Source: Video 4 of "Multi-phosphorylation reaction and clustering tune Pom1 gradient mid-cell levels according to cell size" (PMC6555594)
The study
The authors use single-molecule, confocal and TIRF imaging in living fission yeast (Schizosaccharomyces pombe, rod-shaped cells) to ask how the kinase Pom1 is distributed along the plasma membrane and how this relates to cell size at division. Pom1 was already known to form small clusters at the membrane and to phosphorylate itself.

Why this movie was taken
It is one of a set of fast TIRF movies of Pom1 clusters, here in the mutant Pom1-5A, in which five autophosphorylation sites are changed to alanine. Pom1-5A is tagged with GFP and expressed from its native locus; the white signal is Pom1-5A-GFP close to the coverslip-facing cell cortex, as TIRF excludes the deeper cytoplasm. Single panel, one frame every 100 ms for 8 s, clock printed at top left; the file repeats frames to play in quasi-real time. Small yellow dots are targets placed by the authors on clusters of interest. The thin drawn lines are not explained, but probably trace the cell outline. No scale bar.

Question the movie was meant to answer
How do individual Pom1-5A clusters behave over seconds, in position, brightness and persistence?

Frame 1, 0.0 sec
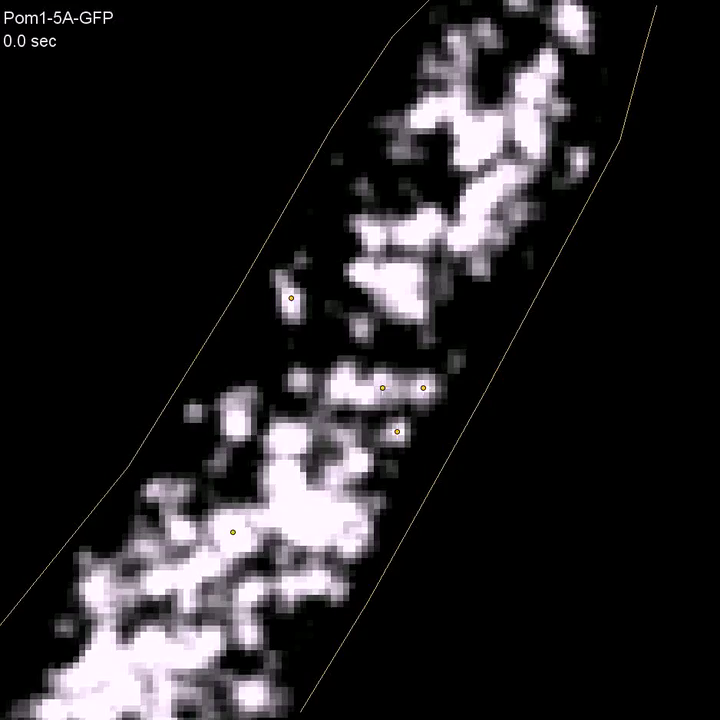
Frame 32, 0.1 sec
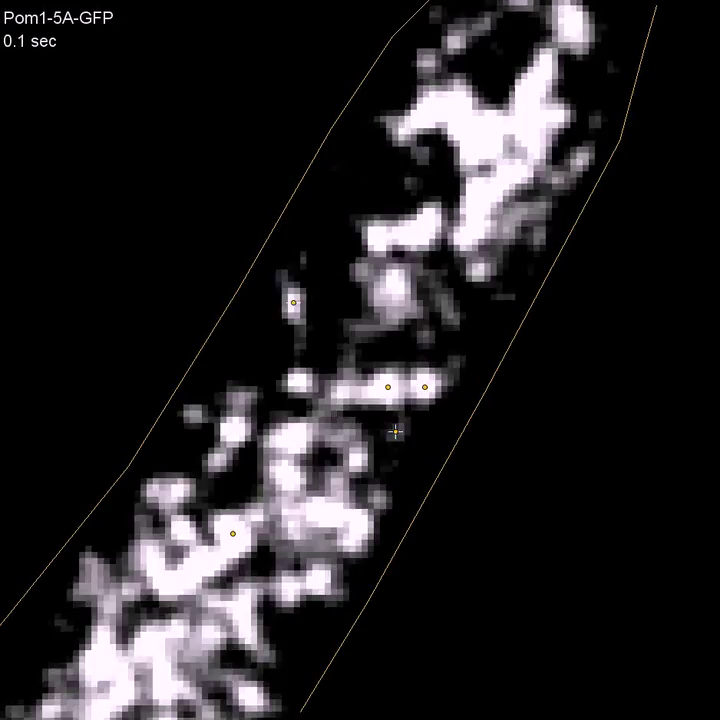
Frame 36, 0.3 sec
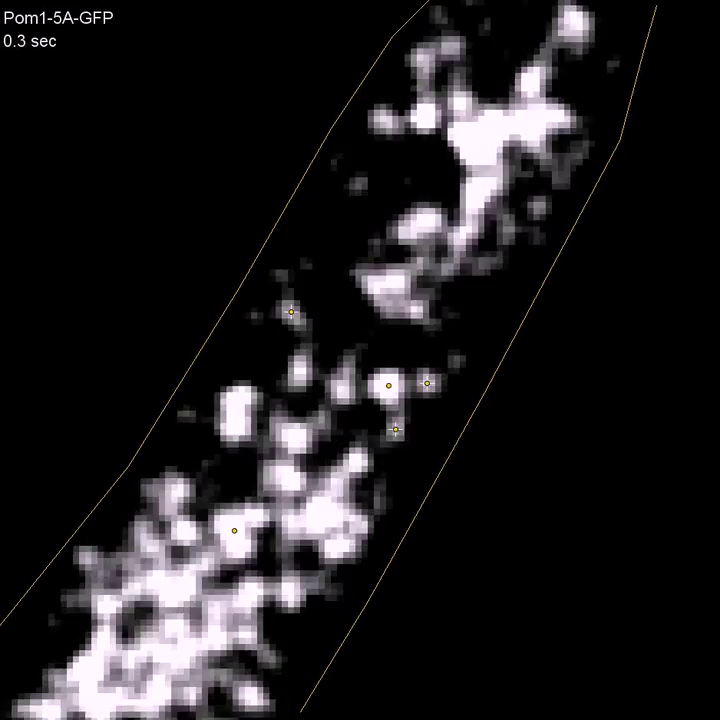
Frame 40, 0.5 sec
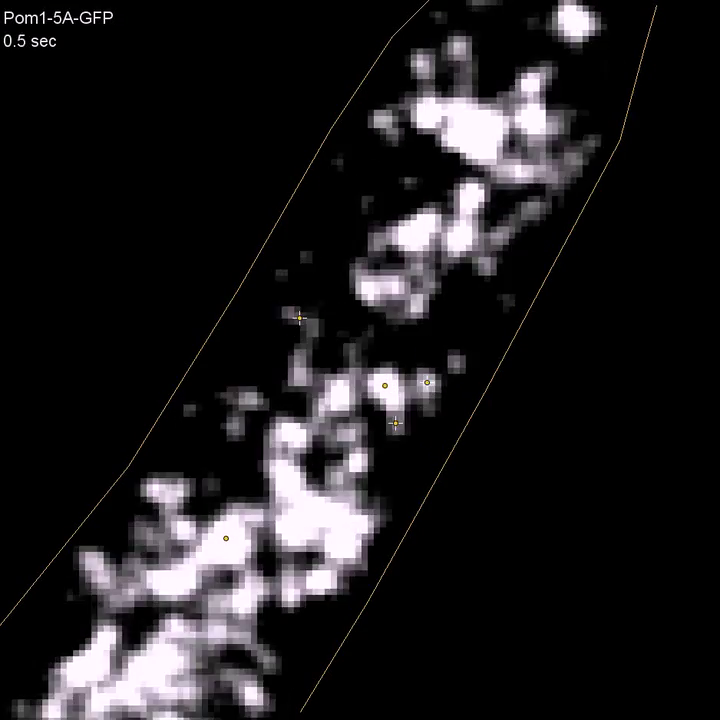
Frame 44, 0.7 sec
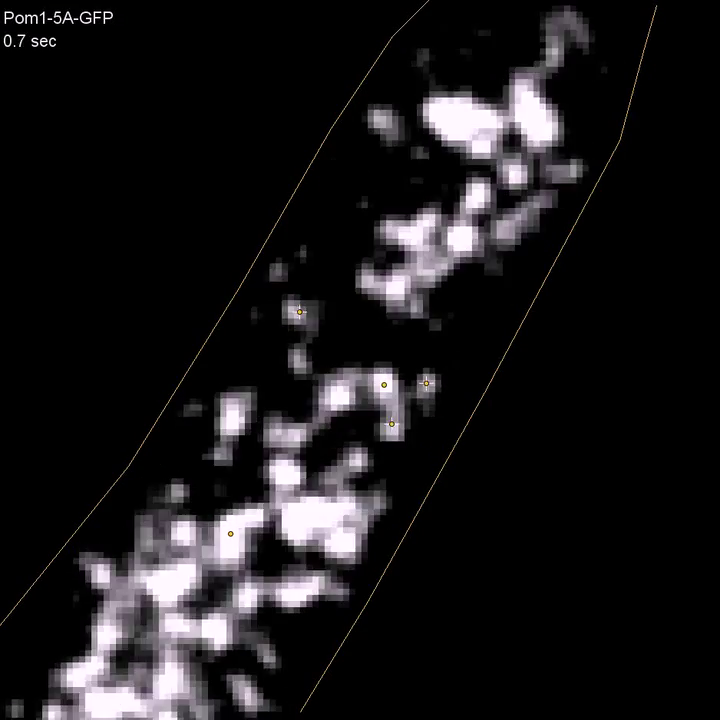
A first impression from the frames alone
One small cortical address is emptied and refilled for 8 s at nearly the same position. Seen: the site is bright at 0.0 s, weak or absent around 0.5-0.9 s, 2.0 s and 3.3-3.8 s, and lit again from about 4.2 s. It is compact and bright at 6.8-7.1 s and visible at 8.0 s, within about a cluster width of its starting place, while the membrane around it stays mostly dark. Late gains occur while total signal is falling, so bleaching alone cannot produce them. Inference: a fixed scaffold, lipid patch or residual undetected oligomer may seed repeated binding of Pom1-5A. Clusters were expected to be defined by their own binding and release, so a remembered address would be extra.

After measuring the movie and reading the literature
A Pom1 spot dims, recovers and stays put
In one yeast cell, one small Pom1 cluster wanders for three seconds, flickers near the limit of detection for about 0.7 seconds, then brightens within about one camera pixel of where it began and stays almost still for four seconds; why it returned there was not tested.

First, what counts against the claim. A fixed scaffold needs a marker, local bleaching or raw intensities, and none is available. The test that could be run, return to old positions after long darkness, does not exceed nearby controls in this movie (gap 0.5 s: n=9; 0.7 s: n=6). And the site itself is not cleanly dark: by a 1.5 px rule its dark runs in the gap last one image each.

Pom1 forms membrane clusters that dim, brighten, split and merge. The reader proposed that one isolated place in a Pom1-5A cell is repeatedly emptied and refilled. What is seen is one event at one site in one cell. From 0 to 3.2 s the cluster wanders; many 'empty' moments are frames in which it or its target lies 3-5 pixels away. At 3.3-3.9 s it flickers near the clipped black level. At 3.8-4.1 s signal returns as an arc with a piece on the cell-edge side, then condenses. From 4.0 s it stays lit and almost still, within a pixel of its start. The drop in mobility holds at matched brightness (median squared step 2.05 to 0.59 px2, 10 pairs each).

At 6.1-7.0 s it brightens about 11-fold while its surroundings stay nearly empty and the rest of the frame dims. Bleaching or merging cannot do that. But about 5 of 38 long-lit late sites gain as much, so this is common behaviour in the cell.

Was something left behind in the gap? The site is brighter than about 95% of equally dim positions, although its core is exactly zero in 2 of 7 images and the light is spread into the flank. I favour a dim remnant that regains signal. That the remnant is a Pom1 oligomer, and that signal comes from the cytosol, is inference. A new arrival from the cell edge is the main rival.

Other movies are mixed: return after 0.3 s of darkness exceeds control here (0.72 vs 0.19, 18 events) and in 2 of 3 others; at 0.7 s in 1 of 4. Early and late maps correlate in 4 of 4, as slow, long-lived clusters would make them.

The source paper already reports dimming to a few pixels with recovery, infers cytosolic binding, and notes a same-place return in Video 1. A companion paper reports confined clusters. What remains is small: this cluster, scored as disappearing at 3.3 s, is followed by a still one at the same place, a caution for scoring lifetimes.

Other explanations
(a) A different cluster arrives, perhaps from the cell edge outside the evanescent field, and settles by chance; about 0.2. For: edge-side piece and arc at 3.8-4.1 s; the early cluster covered 93% of pixels within 3 px and 62% within 6 px, so landing in its territory is easy. Against: settles within 1 px of the start; faint signal at the site throughout most of the gap.
(b) A fixed scaffold or lipid patch captures Pom1; about 0.12. For: late stillness, third lowest MSD among this cell's tracks of at least 3.5 s listed; short-gap returns. Against: no marker; no long-gap excess here; map correlation is equally expected from slow, long-lived clusters. Deciding tests (marker, local bleaching, raw intensities) cannot be run on this file.
(c) Local axial movement of the membrane in the TIRF field; about 0.08. Could brighten a spot in place; does not explain early wandering; not testable here.
Repeated frames, whole-field drift or refocusing, and bleaching alone do not account for the late rise.

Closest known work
Nearest: PMC6555594, the source (opened): same dim-and-regain behaviour, with a same-place reappearance after 0.1 s in WT. PMC6524964 (opened in passages): Pom1-mNG clusters bind and release as pre-formed oligomers, dwell under 2 s on average, confined to submicron corrals in cells but not on artificial bilayers; no return to one site in the passages read. Left as new: only that one 5A cluster scored as gone at 3.3 s is followed, 0.7 s later, by a nearly still one at the same place. PMC4547846 and PMC6345630: search openings only, not opened.

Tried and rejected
Repeated emptying: rejected, many early dips are motion and the one long gap is flicker. Clean 0.7 s darkness: my first wording, withdrawn after a check. Exceptional late gain: rejected, about 5 of 38 late sites match it. Drift, global focus, bleaching alone, lateral merging: do not explain the 6.1-7.0 s rise. Long-gap recurrence: in this movie intervals include zero at gaps of 0.5 and 0.7 s, n=9 and 6; a looser count gave 6 of 10 new spots on previously used positions, without a control. The stricter 2 px darkness rule of a check does not count this site as dark for even 0.3 s, so those returns are other sites. Map correlation mixes persistence with return. Comparison between movies assumes equal camera pixels.

